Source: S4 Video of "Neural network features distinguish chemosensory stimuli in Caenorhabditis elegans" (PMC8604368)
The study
The authors hold young adult C. elegans still in a microfluidic olfactory chip, deliver chemicals to the nose, record calcium in many head neurons at once, and ask whether the activity of the neurons, or the interactions inferred between them, carries information about the stimulus.

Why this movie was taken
It is the NaCl example in a set of five, one worm per chemical. The strain is ZIM1048 (lite-1(ce314) X, msmIs4), whose neurons carry a GCaMP calcium sensor (shown in grey, brighter when calcium rises). The view is the head region, imaged on a Zeiss LSM 880 Airyscan at about 1.1 to 1.6 volumes per second; how each volume was flattened into a frame is not stated. The session lasts 21 min, with seven pulses of NaCl in M9 buffer, each lasting 30 s, 1 min or 3 min. A white square at top right marks when NaCl is present. The study used 200 mM (attractive) or 600 mM (aversive); which one is used here is not stated. The clock is in seconds; no scale bar.

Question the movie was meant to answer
Does the activity of head neurons change when NaCl is added or removed, and if so, in which cells and when?

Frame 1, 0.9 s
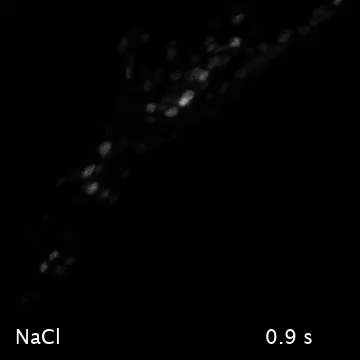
The head nervous system of this *C. elegans* has not yet met salt: no stimulus square is present, so the calcium seen here is unstimulated background. Neurons appear as compact GCaMP spots, mostly somata or nuclei. They form a crowded middle group, probably the ganglia around the nerve ring, with scattered cells toward one end, probably the nose, and a thin file at the other, probably leading into the ventral cord.

From other work, sensory neurons in the amphid organs reach the nose with ciliated dendrites and synapse in the ring. ASEL is excited by rising NaCl and ASER by falling NaCl, and ASH mediates avoidance of very high salt (PMC8429449). Interneurons such as AIA, AIB and AIY pass this on to premotor cells, which also cycle spontaneously in immobilised worms. The seven pulses therefore test for on and off responses against ongoing activity.

Already the cells differ: one elongated spot in the middle group is brightest, a few neighbours and the scattered cells are moderate, and many are barely visible. That could reflect calcium, but also sensor expression or depth. One frame cannot separate these or identify cells; only changes timed to the pulses, and repeated across them, would implicate salt.

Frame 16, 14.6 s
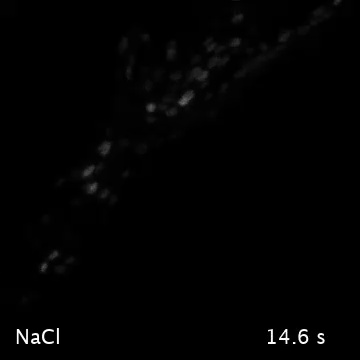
The head neurons are already changing their calcium with no salt present, so the network is active on its own. In the middle group, one small round neuron at the nose-side edge falls by about 6 s, then recovers by 9 s and ends brighter than it began. Its close neighbour loses about half its signal over the same period, and the brightest elongated spot and another cell farther toward the cord also dim strongly. The neurons nearer the nose change much less, by roughly 15% at most.

Opposite trends in adjacent cells argue against a shared focus shift or uniform bleaching, though bleaching may add to the slow declines. The dip and recovery probably reflect voltage-gated calcium entry slackening and then resuming as synaptic drive shifts. The fading cells might instead be settling after the imaging light came on; *lite-1* loss reduces light responses but may not abolish them. These drifts set the baseline that any salt response must exceed.

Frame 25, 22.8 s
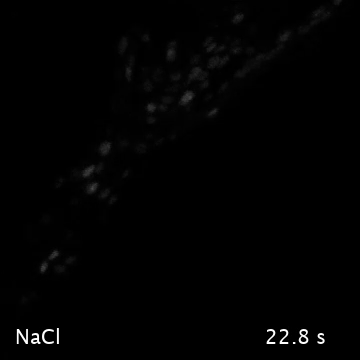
One neuron switches on while several others quiet down, still with no salt at the nose, so the ongoing activity is being redistributed among cells. A small elongated cell at the margin of the middle group, on the side where the cord file runs, is almost invisible at 14.6 s and rises step by step to about four times that level by 22.8 s; a tall deep cell also flares briefly. Meanwhile the fading neighbour of the small round neuron sinks almost into the background by about 20 s, as do one cell of the bright pair beside the elongated spot and a cell farther toward the cord. The elongated spot loses about two thirds of its signal at its nose-side end while its cord-side end holds, so it is probably two overlapping neurons. The cells nearest the nose are steady, but the larger nose-side neurons lose about a quarter, so the decline reaches beyond the middle group.

In similarly restrained worms, AVA command and RME motor neurons show opposed, long-lasting activity linked to backward and forward movement (PMC13661047). This could be such a handover, with synaptic and gap-junction drive shifting calcium entry, but the cells are unidentified. A new rise this late makes settling after light onset a less complete explanation, although bleaching may still contribute.

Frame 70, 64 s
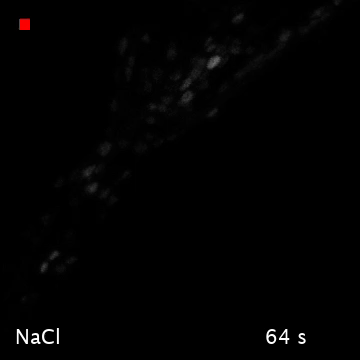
Salt now appears to have reached the nose, and a few neurons in the middle group switch on together. I read the new square as NaCl on, although it differs from the marker described. A cell on the group's cord side, faint through 58.5 s, is the brightest by 64 s; a small elongated cell beside the previously brightest neuron also appears, joined by a diffuse streak that could be neurites or other somata. The nose-side neurons barely change, so this is not a global shift in signal.

A salt-sensing neuron such as ASEL could do this: in other work, rising NaCl drives cGMP signalling that opens TAX-2/TAX-4 channels, and depolarisation lets calcium in. The second cell could be another sensory neuron or a downstream interneuron.

Spontaneous activity remains a rival explanation: before salt, the small round neuron quieted by 31.1 s and a cell near the cord file brightened only transiently. Only repeats at later pulses can separate the two.

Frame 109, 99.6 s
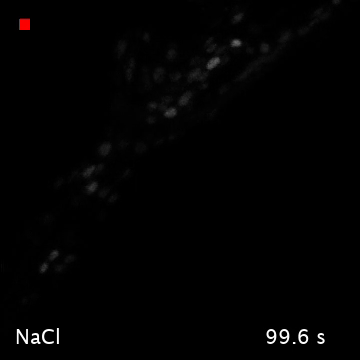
The head network appears to run two processes while salt stays on. The cord-side neuron behaves like an adapting salt responder: its calcium peaks near 67 s, then eases to about half by 99.6 s, while several neighbours hold steady, so bleaching is an incomplete explanation. In other work, ASEL's response to a salt step also decays, but this cell's identity is unknown. The small elongated partner that came on with it has largely faded by 78 s, and a rounder cell deeper in the middle group rises more slowly, peaking near 78 s. Salt also seems to silence cells: a small neuron on the cord side, active for half a minute before the pulse, is lost by 67 s, and the cord-side end of the central spot falls by about 40%. These could be off cells, inhibited when salt rises.

Between 94 and 99.6 s, a small round neuron at the cord end and another toward the nose side of the group switch on strongly, with a fainter third near the cord file. Meanwhile the elongated marginal cell drops almost into the background, as do two small cells near the nose-side margin. With salt on for over 30 s, this looks more like a network handover, possibly between opposing motor sets coupled by synapses and gap junctions, than direct sensing, though salt could have biased its timing.

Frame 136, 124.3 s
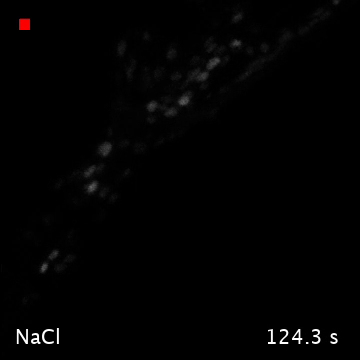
The head network holds the state it entered near 97 s and recruits more cells into it while salt stays on. The three neurons that switched on together ease from their peaks, the cord-end cell and its nose-side partner by about a third and a quarter, but all stay far above their earlier level, and the marginal cell they replaced remains near background. From about 102 s other neurons join them: one cell of the bright pair, the nose-side member of the central spot, and, more irregularly, the round cell at the group's nose-side edge.

These late joiners therefore belong to the same set, not to an opposing one; the lag of several seconds suggests that they are driven by the cells that switched first, though no connection is shown. The easing lasts longer than GCaMP's usual seconds-scale decay, so calcium itself probably falls slowly under sustained depolarisation.

The presumed salt responder keeps easing down, consistent with adaptation, and the rounder deep cell fades after a brief rebound near 105 s. A large neuron between the middle group and the nose nearly doubles, and a neighbour rises with it, perhaps integrating the same drive. With no change in salt, none of these changes is a simple on or off response.

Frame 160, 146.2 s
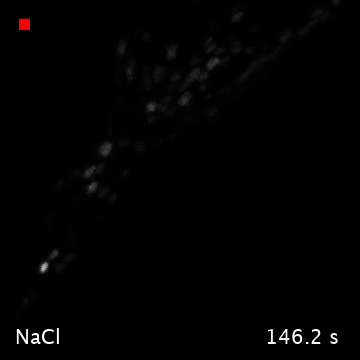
The nose-side neurons do not all stay quiet: one of the two brightest cells nearest the nose dims slightly, then starts a strong calcium rise after 138 s and is the brightest neuron by 146.2 s, about three times its level at 138 s. Its immediate neighbours hardly change, so this is probably depolarisation of one cell, not a shift in focus. With salt continuously on since about 60 s, the long delay argues against a direct onset response; spontaneous firing, mechanosensory input or delayed network drive could explain it.

The middle group leaves its state at the same time. The set active since about 97 s collapses together between 141 and 146 s: the cord-end cell, its nose-side partner, the cell near the cord file, one of the bright pair and the nose-side central cell all lose half or more of their signal. As they fall, the round nose-side edge cell and a tall deep cell flare, and the marginal cell begins to recover. A joint collapse with a brief flare at the transition fits two opposed network states, as with the AVA and RME neurons of similarly restrained worms (PMC13661047), but no cell here is identified. The large nose-side neuron stopped climbing near 132 s.

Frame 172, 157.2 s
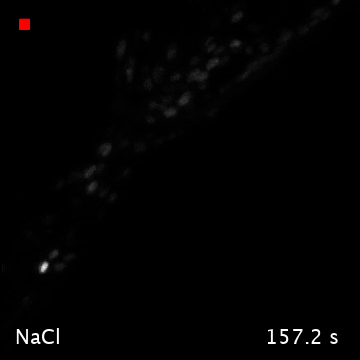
The middle-group neurons switch state and switch back within about ten seconds while salt stays on. The slender marginal cell is active near 149-154 s, when the cord-end cell and its companions are quiet and the round nose-side edge cell loses most of its calcium. By 157.2 s the marginal cell is back near background and the earlier set has returned: the edge cell's deeper neighbour starts to rise by 154.4 s, and the cord-end cell, the cell near the cord file and one cell of the bright pair rise within about three seconds of it. The nose-side central cell follows slightly later.

Near-simultaneous onsets, paired with the marginal cell's fall, fit a network flipping between two opposed sets better than activity handed along a chain. The presumed salt responder falls by about a quarter as this happens, so its decay may combine adaptation with network drive. The neuron nearest the nose peaks near 152 s and stays high, so its depolarisation is sustained rather than a brief burst.

If the square marks salt, this pulse has passed 90 s and must be a 3 min one. These late changes are then probably network activity, with salt removal still to test.

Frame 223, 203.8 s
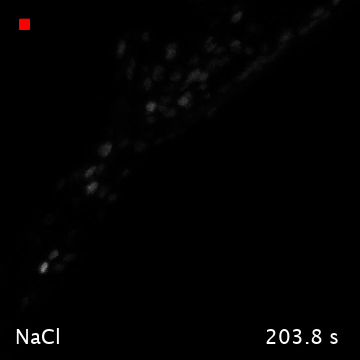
The middle-group neurons leave and re-enter one activity state while salt stays on, then begin to leave it again. In that state the cord-end cell, the cell near the cord file, the edge cell's deeper neighbour and one cell of the bright pair are active together. All fall between 168 and 174 s, while the slender marginal cell and a small cord-side cell rise. The first set is back by 179-182 s and starts to fall again by 203.8 s. The round nose-side edge cell and a tall deep cell flare at each exit, near 171 and 204 s, and the nose-side central cell joins several seconds after each entry and dims at the exit.

This repeated opposition supports two alternating states. Mutual inhibition between premotor sets could produce it; in similarly restrained worms, AVA and RME neurons oppose each other over long periods and SMD motor neurons alternate faster (PMC13661047). The flaring cells could be such a faster class, but this is a guess.

The presumed salt responder is at or below its pre-salt level by about 171 s, so it adapts fully within two minutes of salt. Its slender partner flares alone near 196 s with salt unchanged, so it is not driven only by onset. The neuron nearest the nose loses calcium slowly throughout, probably through adaptation or waning drive.

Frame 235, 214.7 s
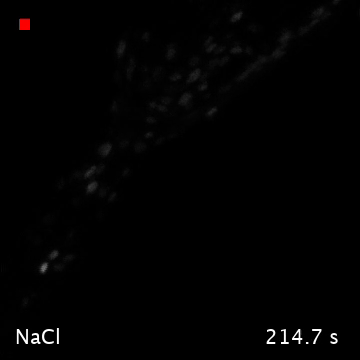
The middle-group network completes its switch into the marginal-cell state, again with salt still on. The cord-end cell, the cell near the cord file, the edge cell's deeper neighbour and one of the bright pair are all close to background by 209-212 s, and the round edge cell that flared at 203.8 s follows them by 212 s. The slender marginal cell begins rising by 206.5 s and stays up from 209.2 s. A small cell near the nose-side margin follows more weakly, and a small cord-side cell, the one silenced at the first salt onset, stands out by 214.7 s. The same marginal cell was active before salt and during the brief gaps near 150 and 174 s, so this looks like one recurring state.

The sets overlap for several seconds, so the handover is graded; falling calcium and GCaMP's own decay may lag behind the electrical switch. One of the larger nose-side neurons also dims by about a quarter, while the others fall less, so part of the nose-side group follows the change. A third collapse of the first set during constant salt favours a recurrent circuit rhythm over a direct sensory response; salt removal remains untested.

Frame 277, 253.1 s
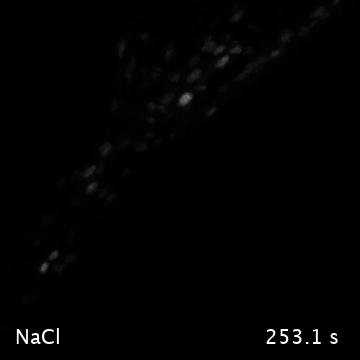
The head network responds to salt removal: after about 25 s of near-steady activity, several neurons switch on within 10 s of the NaCl marker disappearing, between 239.4 and 242.1 s, about 3 min after onset. Two small adjacent cells on the cord side come first, rising by 245 s and strongly active by 248-250 s. One lies beside the presumed on responder, which itself stays dark, so on and off signals belong to different cells. One of the two bright cells nearest the nose also rises by about half, peaking near 245 s. The central spot follows, starting by 248 s, and is the brightest by 253.1 s.

This timing fits an off response. In other work, falling NaCl excites ASER, whose glutamate activates AIB (PMC6333676), an interneuron linked to reversals and turns, and ASER's response grows with longer salt exposure (PMC8429449). The faster cord-side cells could be sensory and the central one downstream, but none is identified.

The first set stays off and the slender marginal cell hardly changes, so removal did not simply trigger another state switch. The brightest cell nearest the nose declines over the same seconds, opposite to its neighbour, which argues against a focus shift. Later removals must repeat this.

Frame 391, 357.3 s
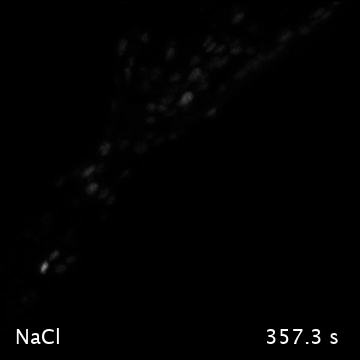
The head network winds down slowly after salt removal rather than switching again. With no NaCl marker visible, the central spot peaks near 259 s and then loses about half its calcium over the next 90 s or so, but remains the brightest in the middle group. The cord-side cell that responded first to removal declines in parallel and is a diffuse trace by 340.8 s. Its neighbour and the nose-side cell that responded with it are briefer: the nose-side cell is back to baseline by about 261 s and the neighbour by about 295 s. The off response therefore has transient and prolonged components.

The brightest neuron nearest the nose falls until about 289 s, then rises to nearly twice that level by 357 s, and several small middle-group cells hold their signal, so uniform bleaching cannot explain the losses, though it may contribute.

Decay this slow outlasts GCaMP's own kinetics, so calcium entry is probably waning through sensory adaptation or fading synaptic drive. The set that alternated during salt stays off throughout, while a small cord-side cell flickers late in the interval. Salt may therefore have promoted the alternation, although one interval is too little to show it.

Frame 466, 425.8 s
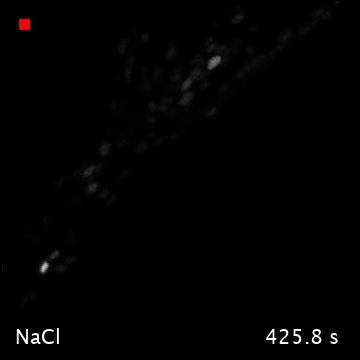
The head network first makes a partial state switch without salt, then responds to a second pulse. From about 393 to 415 s the cord-end cell and the cell near the cord file come on together while the slender marginal cell drops to near background. Some other members of the first set do not join, and the nose-side edge cell and one larger nose-side neuron rise only briefly near 409 s. Salt is therefore not needed for the handover, and this one is incomplete and already reversing before the marker appears, between 417.6 and 420.3 s.

The pulse then recruits the same pair as the first, the best evidence so far for a true on response. The slender partner is already rising at 423 s, when the cord-side responder is still at baseline; by 425.8 s both are strongly active and the responder is the middle group's brightest cell. The partner therefore leads slightly here and could be the more direct sensor, with the responder either slower or downstream. An ASEL-like neuron could be either one, and ASH is possible if the salt is aversive.

The brightest neuron nearest the nose also jumps by about 40% at onset, so it too may carry a salt signal, while its neighbour is steady. The marginal cell's recovery at this time began before salt. The central spot had kept losing calcium to this point.

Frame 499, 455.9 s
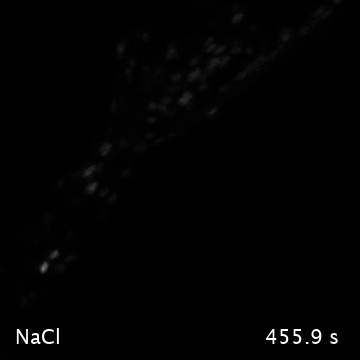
The presumed salt responder on the cord side of the middle group loses its activity around salt removal, strengthening the link between its calcium and NaCl. It peaks near 429 s, eases by about 40% while the marker is on, and is still the group's brightest cell at 450.5 s, just after the marker disappears (between 447.7 and 450.5 s). By 455.9 s it has fallen by more than half again. That slow-then-fast course suggests partial adaptation followed by loss of sensory drive, as in an ASEL-like or ASH-like cell.

Its slender partner fades by about 437-440 s with salt still on, so it reports onset more transiently. The rounder deep cell strengthens near 440 s and then fades, as it did more slowly in the first pulse, perhaps from delayed drive.

The nose-side cell that answered the first removal brightens again, by about a quarter at 450-453 s, and the two small cord-side off cells become modestly clearer at 455.9 s. The central spot has not yet risen, but at the first removal it started only about 7 s after the marker disappeared, so it is too early to say whether it will respond. The off response thus begins to repeat, so far more weakly than after the 3 min pulse.

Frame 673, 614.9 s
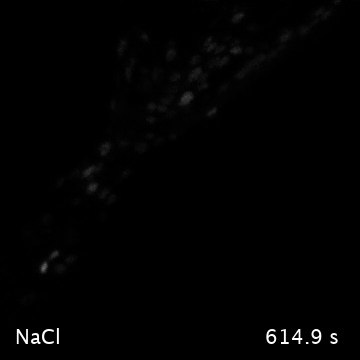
The middle-group neurons track salt in opposite directions through two more 30 s pulses. After each of three removals the central spot rises within about 10 s, mostly at its cord-side end, and it falls to less than half within about 10 s of each of the two onsets. The presumed cord-side responder does the reverse: it rises during salt, reaches about half its second-pulse peak, and is back to background within about 10 s of each removal. In the shorter views between pulses it is dark.

The onset sequence is resolved here. The slender partner starts about 4 s after the marker, before the responder in both pulses, and the central cell falls as the partner peaks; the responder climbs only afterward, over 10-15 s. The responder at 483.4 s is therefore still waiting to be driven, not failing. The rounder deep cell rises last. This order fits a fast on sensor that inhibits an off cell and recruits slower cells, though parallel sensing would look the same.

In other work, ASEL and ASER show such opposition, with ASEL inhibiting and ASER exciting the interneuron AIB (PMC6333676), so the central cell could be ASER-like or AIB-like. A small cell at the cord end flickers, mostly without salt, and the first set stays off, so these responses ride on a quiet network.

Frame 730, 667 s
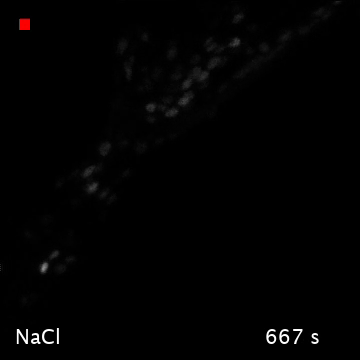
The head network changes state before salt returns, then shows a salt-timed change on top. Activity is nearly steady to 640 s. Between 645 and 653 s, without the marker, the cord-end cell switches on, the edge cell's deeper neighbour and the cell by the cord file follow, and the slender marginal cell falls almost to background; one cell of the bright pair and the nose-side central cell climb more slowly. These are the same members in the same order as at 97 s, so this is the recurring state, and it started here without salt. The round nose-side edge cell is also rising before the marker appears, between 658.8 and 661.5 s.

Salt then adds its own signature. The slender partner is up by 664 s, the presumed cord-side responder begins to rise by 667 s, and the brightest neuron nearest the nose jumps by about a quarter. At the central spot the two overlapping cells now separate: the cord-side member loses about a third of its calcium by 667 s, as at earlier onsets, while the nose-side member keeps what it gained in the handover. On and off cells thus keep responding even as the motor-like state changes around them. One larger nose-side neuron also rises, but it may follow the state rather than salt.

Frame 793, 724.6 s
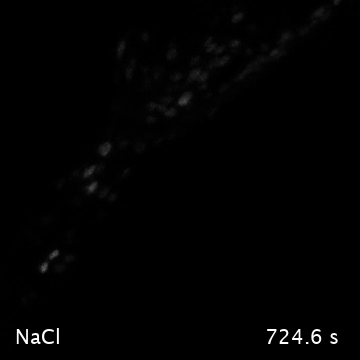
The presumed salt responder adapts almost completely while salt is still on: its calcium peaks near 675 s, has nearly halved by 686 s and is close to its neighbours' level by 694 s, although the marker lasts to about 720 s. Its slender partner has faded by 675 s. Both therefore report salt onset more than continued salt.

The central spot brightens by 678 s and stays high, but only at its nose-side end; the cord-side end remains low for the whole pulse. The brightening therefore belongs to the neuron that follows the network state, and the off cell beside it stays suppressed by salt. The first set remains active, easing slowly, and the round nose-side edge cell bursts near 667, 694 and 715 s without any change in salt.

The nose-side neurons join in. The large one more than doubles by 697 s and a neighbour rises with it, as in the first long activation of this set, so they probably take drive from that state. One of the two bright cells nearest the nose climbs and peaks near 716 s, before removal, then begins to fall. By 724.6 s, just after the marker goes, the first set starts to fade and a small cord-side off cell appears; the central off cell has not yet risen, which is within its usual delay.

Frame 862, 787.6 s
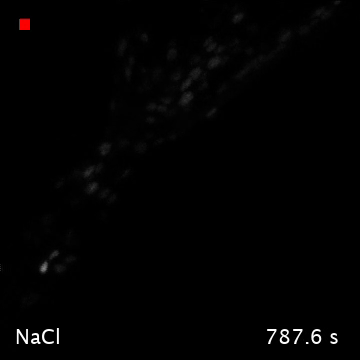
The head network shows an off phase after salt removal, then an on response when salt returns. The cord-side member of the central spot starts to rise near 727 s, about 7 s after the marker goes, more than doubles by 736-744 s and then declines slightly. With the marker on from about 781 s it is falling by 785 s and has lost a third or more by 787.6 s. The slender partner and the brightest neuron nearest the nose are both up by 785 s, and the presumed responder follows by 787.6 s. The same combination at 667 s was mixed with a handover; here activity was nearly steady beforehand, so salt is the likelier trigger.

A state change also surrounds removal. Between about 722 and 733 s the cord-end cell, the edge cell's neighbour, one of the bright pair and the nose-side central cell all fall to background, and the slender marginal cell recovers between about 735 and 746 s. The large nose-side neurons and the bright cell nearest the nose that had climbed late in the pulse drop with them. This reverses the switch near 650 s; its onset within seconds of removal suggests salt removal may have triggered it, but a coincidence cannot be excluded from one event.

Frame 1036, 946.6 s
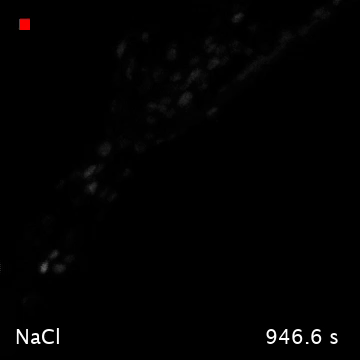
The head network repeats its opposing on and off phases through the rest of one pulse, a removal and a new onset. The off cell in the central spot stays low until the marker goes at about 841 s, begins to rise 4-7 s later, peaks near 859 s and is cut by more than half within 10 s of salt returning at about 901 s. A small cord-side off cell rises just ahead of it at removal. Falling NaCl could excite these cells directly, as in ASER, or release them from inhibition by salt-driven cells.

On cells respond more briefly than before. The presumed responder peaks near 790-793 s and is back to baseline by 801 s with salt still on, apart from small later bumps. At the next onset the slender partner flares by 905 s and fades within about 10 s, and the responder rises weakly from 908 s. This is its weakest onset so far, suggesting desensitisation or bleaching.

Two neurons nearest the nose also follow salt. The brightest one rises by about half at both onsets, as early as the partner. The round one beside it, silent in earlier pulses, switches on by 793 s, dips near 801-804 s, stays high to the end of salt, falls after removal and returns at 905 s. The first set stays off throughout, so none of this needs a state change.

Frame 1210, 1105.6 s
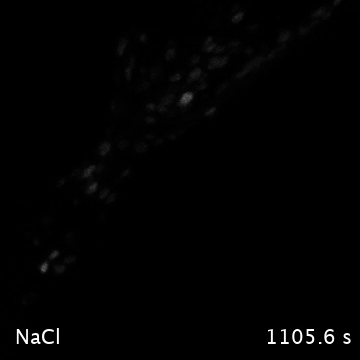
The head network enters its recurring state while salt stays on, holds it for nearly two minutes, and leaves it just before removal. Between 958 and 960 s the cord-end cell, the cell by the cord file and the edge cell's neighbour switch on as the slender marginal cell sinks almost to background; one of the bright pair and the nose-side central cell climb over the next 20 s. The large nose-side neuron rises later still, to a broad peak near 990-1010 s. Two brief dips, near 1034 and 1054 s, hit the set together and coincide with bursts of the round nose-side edge cell, and the set recovers each time. It collapses as a unit between 1073 and 1078 s, shortly before the marker disappears at about 1080 s, so removal did not cause this switch.

The central spot again contains both signals: during salt only its nose-side member rises, with the state, while the cord-side off cell stays low. After removal the small cord-side off cell appears by 1084-1086 s and the central off cell rises from 1086 s to be the brightest in the group, repeating its off response. The marginal cell has returned. The round neuron nearest the nose stays active through salt and fades afterward, and the brightest one beside it dips by about a third, so both follow salt.

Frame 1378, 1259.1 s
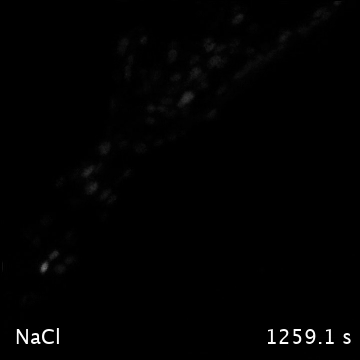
The head network settles after the last salt pulse instead of switching state again. With no NaCl marker in any view, the central off cell loses calcium, fastest over the first minute or so, yet remains the brightest cell of the middle group, and the slender marginal cell dims by about half. The set that alternated during salt stays off. This repeats the slow relaxation after the first 3 min pulse and supports a prolonged off response: calcium entry probably wanes as sensory drive adapts or synaptic input fades.

The neurons nearest the nose do not simply settle. The brightest one, low after removal, rises by more than half by 1130 s and then stays high, which rules out uniform bleaching or a focus shift as the cause of the central decline, though bleaching may add to the general dimming. The round cell beside it waxes and wanes twice without salt, near 1138 and 1225 s, so its activity is not set by salt alone. A small cord-side cell also flickers until about 1135 s.

Over the session the alternating set was active for about half of the time with salt and under a tenth of the time without it, so salt may favour it. It also began twice without salt, so salt is not required, and the episodes are too few to be sure.

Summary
The worm's head neurons carry repeatable salt signals on top of a two-state network rhythm. At all seven onsets a slender middle-group neuron flares briefly, usually about 4 s after the marker; a cord-side neuron follows, usually one sample (about 3 s) later, and weakens across pulses. The bright central spot appears to be two overlapping neurons. Its cord-side member is an off cell: low in salt, rising about 7-10 s after all seven removals, with small cord-side cells just ahead of it. Its nose-side member instead follows the network state.

That state involves a set of at least four cells, opposed by a slender marginal cell. It is on before salt (0.9 s), then from about 97 s with short gaps to 204 s, partly at 396-415 s, and at 648-725 and 958-1075 s. In similarly restrained worms AVA and RME neurons oppose each other in this way (PMC13661047). ASEL and ASER report salt increases and decreases (PMC6333676), but no cell here is identified.

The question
Yes, for this worm. Adding NaCl raises the slender cell and the cord-side cell each time and lowers the central off cell whenever it was clearly active beforehand. The brightest neuron nearest the nose also jumps at onset in pulses 2, 5, 6 and 7, and a round one beside it is active in pulses 6 and 7. Removal raises the central off cell and a small cord-side cell each time, most strongly after the first 3 min pulse. State switches are mostly not locked to salt edges: two began without salt, and the last ended just before removal. One worm, unknown concentration, unknown fluid delay and no buffer-only control leave true latency, cell identity, flow effects and aversive versus attractive coding open.

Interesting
1. Two overlapping central neurons explain why that spot seemed to break its own rule at 678 s: only the state-following member brightened, while the off cell stayed low. Fairly sure of the separation, unsure of identity. Test: NeuroPAL identification, and *gcy-22* mutants, which disrupt ASER sensing (PMC7723421).

2. Off responses are largest after the first 3 min pulse, and the cord-side off cell leads the central one by about 3 s. ASER is sensitised by longer salt exposure (PMC8429449), so this could be ASER-like drive onto an interneuron. The second 3 min pulse gave a smaller response, so confidence is moderate to low. Test: randomised pulse lengths, in wild type and *unc-13* mutants, which impair synaptic release.

3. The alternating set was on for about 47% of salt time but 8% of salt-free time, and the nose-side neurons gained onset responses only in later pulses. Salt may bias the motor-like state and sensitise some cells with experience; the episodes are few, so confidence is low. Test: buffer-to-buffer switches with the same schedule, and more worms.

